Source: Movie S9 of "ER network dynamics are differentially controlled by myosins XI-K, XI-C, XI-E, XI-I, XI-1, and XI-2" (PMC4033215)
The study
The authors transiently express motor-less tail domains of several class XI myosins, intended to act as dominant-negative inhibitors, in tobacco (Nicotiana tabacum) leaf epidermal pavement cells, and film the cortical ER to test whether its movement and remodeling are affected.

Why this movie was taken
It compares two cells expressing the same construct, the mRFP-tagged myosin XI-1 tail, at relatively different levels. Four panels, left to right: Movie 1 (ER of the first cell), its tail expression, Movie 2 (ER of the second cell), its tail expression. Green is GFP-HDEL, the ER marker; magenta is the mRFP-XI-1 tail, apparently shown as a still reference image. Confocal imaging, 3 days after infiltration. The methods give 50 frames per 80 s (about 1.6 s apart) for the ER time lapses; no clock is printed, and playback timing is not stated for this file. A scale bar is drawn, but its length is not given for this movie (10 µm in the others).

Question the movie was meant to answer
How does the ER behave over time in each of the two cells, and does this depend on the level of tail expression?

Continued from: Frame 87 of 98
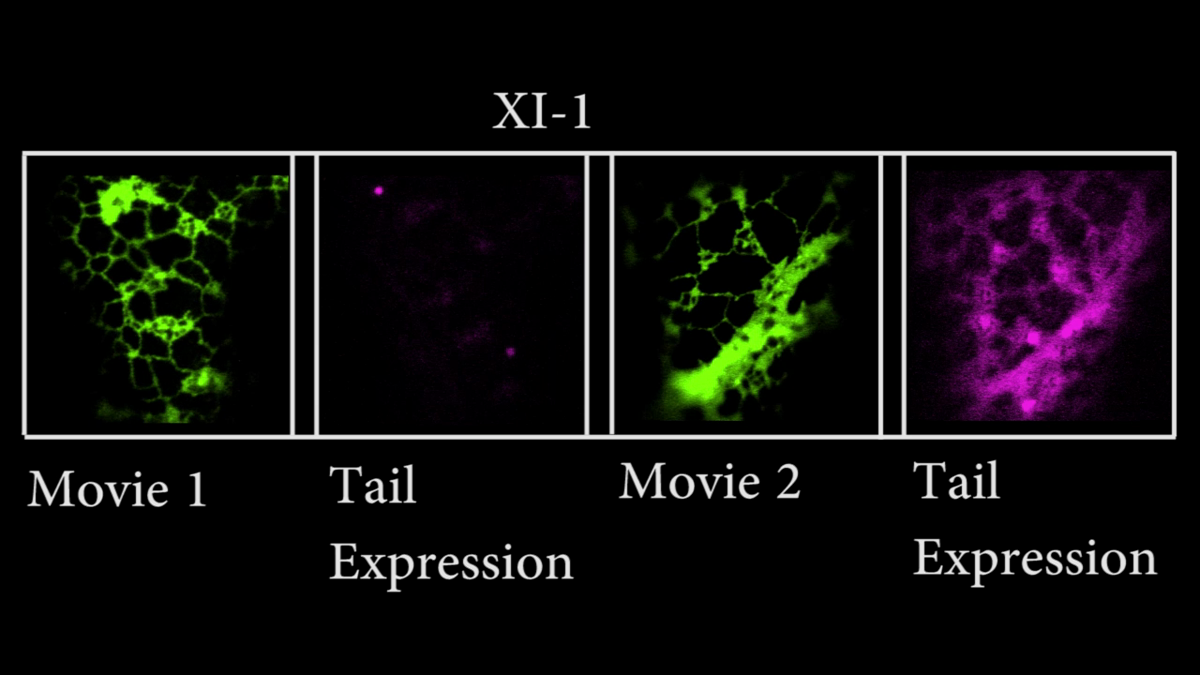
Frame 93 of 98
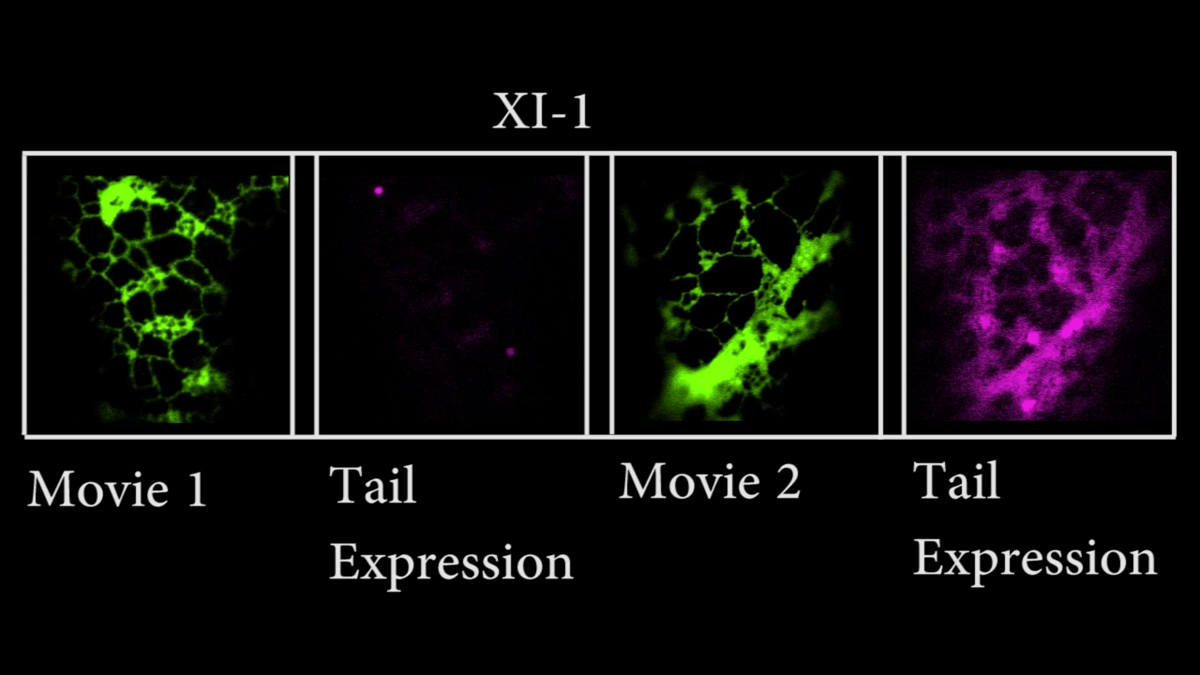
The high-tail cell's ER continues the opening begun in the last interval, as the strand's upper-middle stretch becomes a mesh of small loops beside a narrower dense band. The pointed projection blunts and merges into a blocky patch where the looped cluster's link joins, so it was a transient extension. On the opposite side, the strand's side arm first extends and thickens, then broadens and perforates, which suggests that membrane is being moved into it as well as along the strand. Beside the deep bay, a short tubule with a bulbous free end is exposed as the sheet around its base draws back. Its tip does not advance, so it is a remnant left by retracting sheet rather than a growing tubule, and the fixed tip suggests a point of attachment at the cortex.

The looped cluster narrows, with its apex filled, and the honeycomb becomes more compact, yet both keep their places, as do the facing polygon and outer tubules.

In the low-tail cell, the central patches loosen slightly while the main polygons and broad cisterna hold. High tail expression still permits local sheet–tubule conversion, even though the whole network turns over more slowly than in this paper's tail-free control movie.

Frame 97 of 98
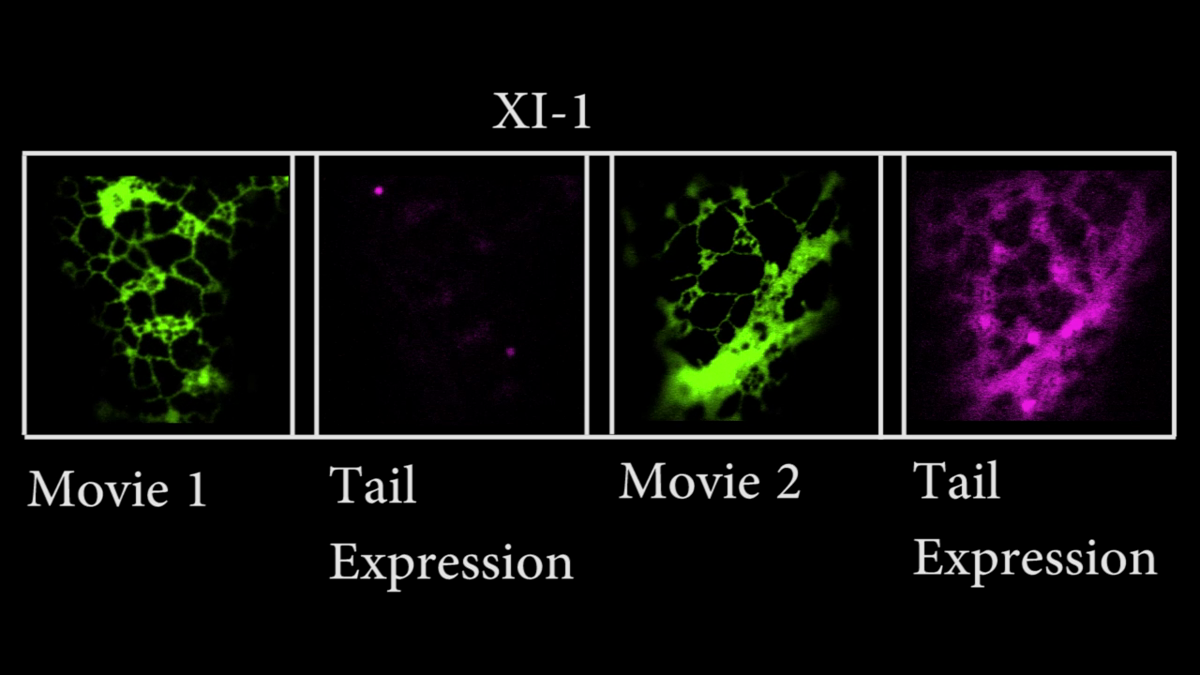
The high-tail cell's ER is still converting between sheet and tubules as the movie ends. In the strand's upper-middle stretch, the mesh of small loops and the dense band beside it merge into a more even, finely perforated sheet, while the hole at mid-strand persists and becomes irregular. The blocky patch at the looped cluster's link rounds into a knob, and a notch sets it off from the upper end. Membrane is probably shifting along the strand again, with depth a possible contributor.

Above the looped cluster, the filled apex thins and a short, apparently free-ended tubule branches from it, so remodeling also reaches the outer network. The bulb-ended tubule in the bay persists, as do the honeycomb, facing polygon and long tubules.

In the low-tail cell, the broad cisterna and perforated patches reshape modestly on a stable mesh. Across the movie, this higher tail level does not stop remodeling, and the low-tail cell is the stiller of the two. Both are stiller than the ER in this paper's tail-free control movie, so partial inhibition in both cells is plausible; with one cell per condition and different architectures, it is not proven.

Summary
In these leaf epidermal cells, the cortical ER is a continuous network of tubules, junctions and sheets, normally moved largely by class XI myosins on actin. Motor-less XI-1 tail should compete with them, probably for cargo sites (as shown for P-bodies, PMC8153422). The file shows 49 distinct images, each twice, so at 1.6 s per image it spans about 77 s, or 0.8 s per numbered frame. The low-tail cell is the XI-1 cell of Movie S8, with the same scale bar, 10 µm.

In the low-tail cell, the broad cisterna and most polygons persist from frame 1 to 97. The lower perforated patch swings about 20° by frame 29 and then loses its oval outline, and the cisterna clears a small opening by about 65.

In the high-tail cell, a tubule sprouts at 19, grows at about 0.5 µm/s and joins the framework at 25, splitting one opening into two polygons that persist. Along the thick, probably cytoplasmic, strand, ER narrows and perforates (29–39), spreads (49), consolidates and takes in a neighbouring cisterna (61–73), then perforates, partly closes and reopens (77–97). Beside it, a looped cluster draws out (9), gathers (19–21), rounds up (59–61) and becomes triangular (69–77). Long outer tubules hold. Sliding membrane and sheet–tubule interconversion probably explain most strand changes, with some focus contribution.

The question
The movie answers this partly. Both ERs remodel locally on a persistent framework. The image correlates with itself 8 s later at 0.91 in the low-tail cell and 0.86 in the high-tail cell, so the high-tail ER is somewhat more active, mainly along and beside its strand. Within this pair, more tail does not give a stiller ER.

Neither cell is normal by comparison with the tail-free control (Movie S1), where the same correlation is 0.60. Tail may therefore already inhibit at low level, with the high-tail cell slowed from a faster start. That is a guess: there is one cell per condition, the regions differ in architecture and ER density, and the tail is a still image. Dependence on level is not settled.

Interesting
1. Some ER points stay fixed while neighbouring membrane moves. A looped junction keeps its place as the strand spreads toward it (29–49), and a bulb-ended tubule's tip stays put while sheet retracts around it (79–97). They may be anchored at ER–plasma membrane contacts, which stabilise cortical ER in other work (PMC5100027). Persistence is clear, anchoring is a guess. Image VAP27, NET3C or SYT1, and track these points after actin depolymerisation.

2. The strand's ER opens and closes without streaming away. Its holes and bands drift only a few micrometres in the whole movie, below about 0.1 µm/s and not all in one direction, against about 4 µm/s for cytoplasmic streaming in Arabidopsis petiole epidermis (PMC7689712). Either the tail has stalled this strand's ER or cortical ER here is tethered. Confidence in the slow drift is good, in the cause low. Track Golgi and labelled actin in the same strand with and without tail.

3. In the high-tail cell, gaps in the tail signal resemble large ER openings, and in the low-tail cell a faint tail haze seems to lie over the sheet patches. The tail may follow ER-rich cytoplasm or bind ER-associated cargo; bleed-through from GFP could explain the faint haze. Confidence is low from still images. Two-colour time-lapse with free mRFP as control would test it.

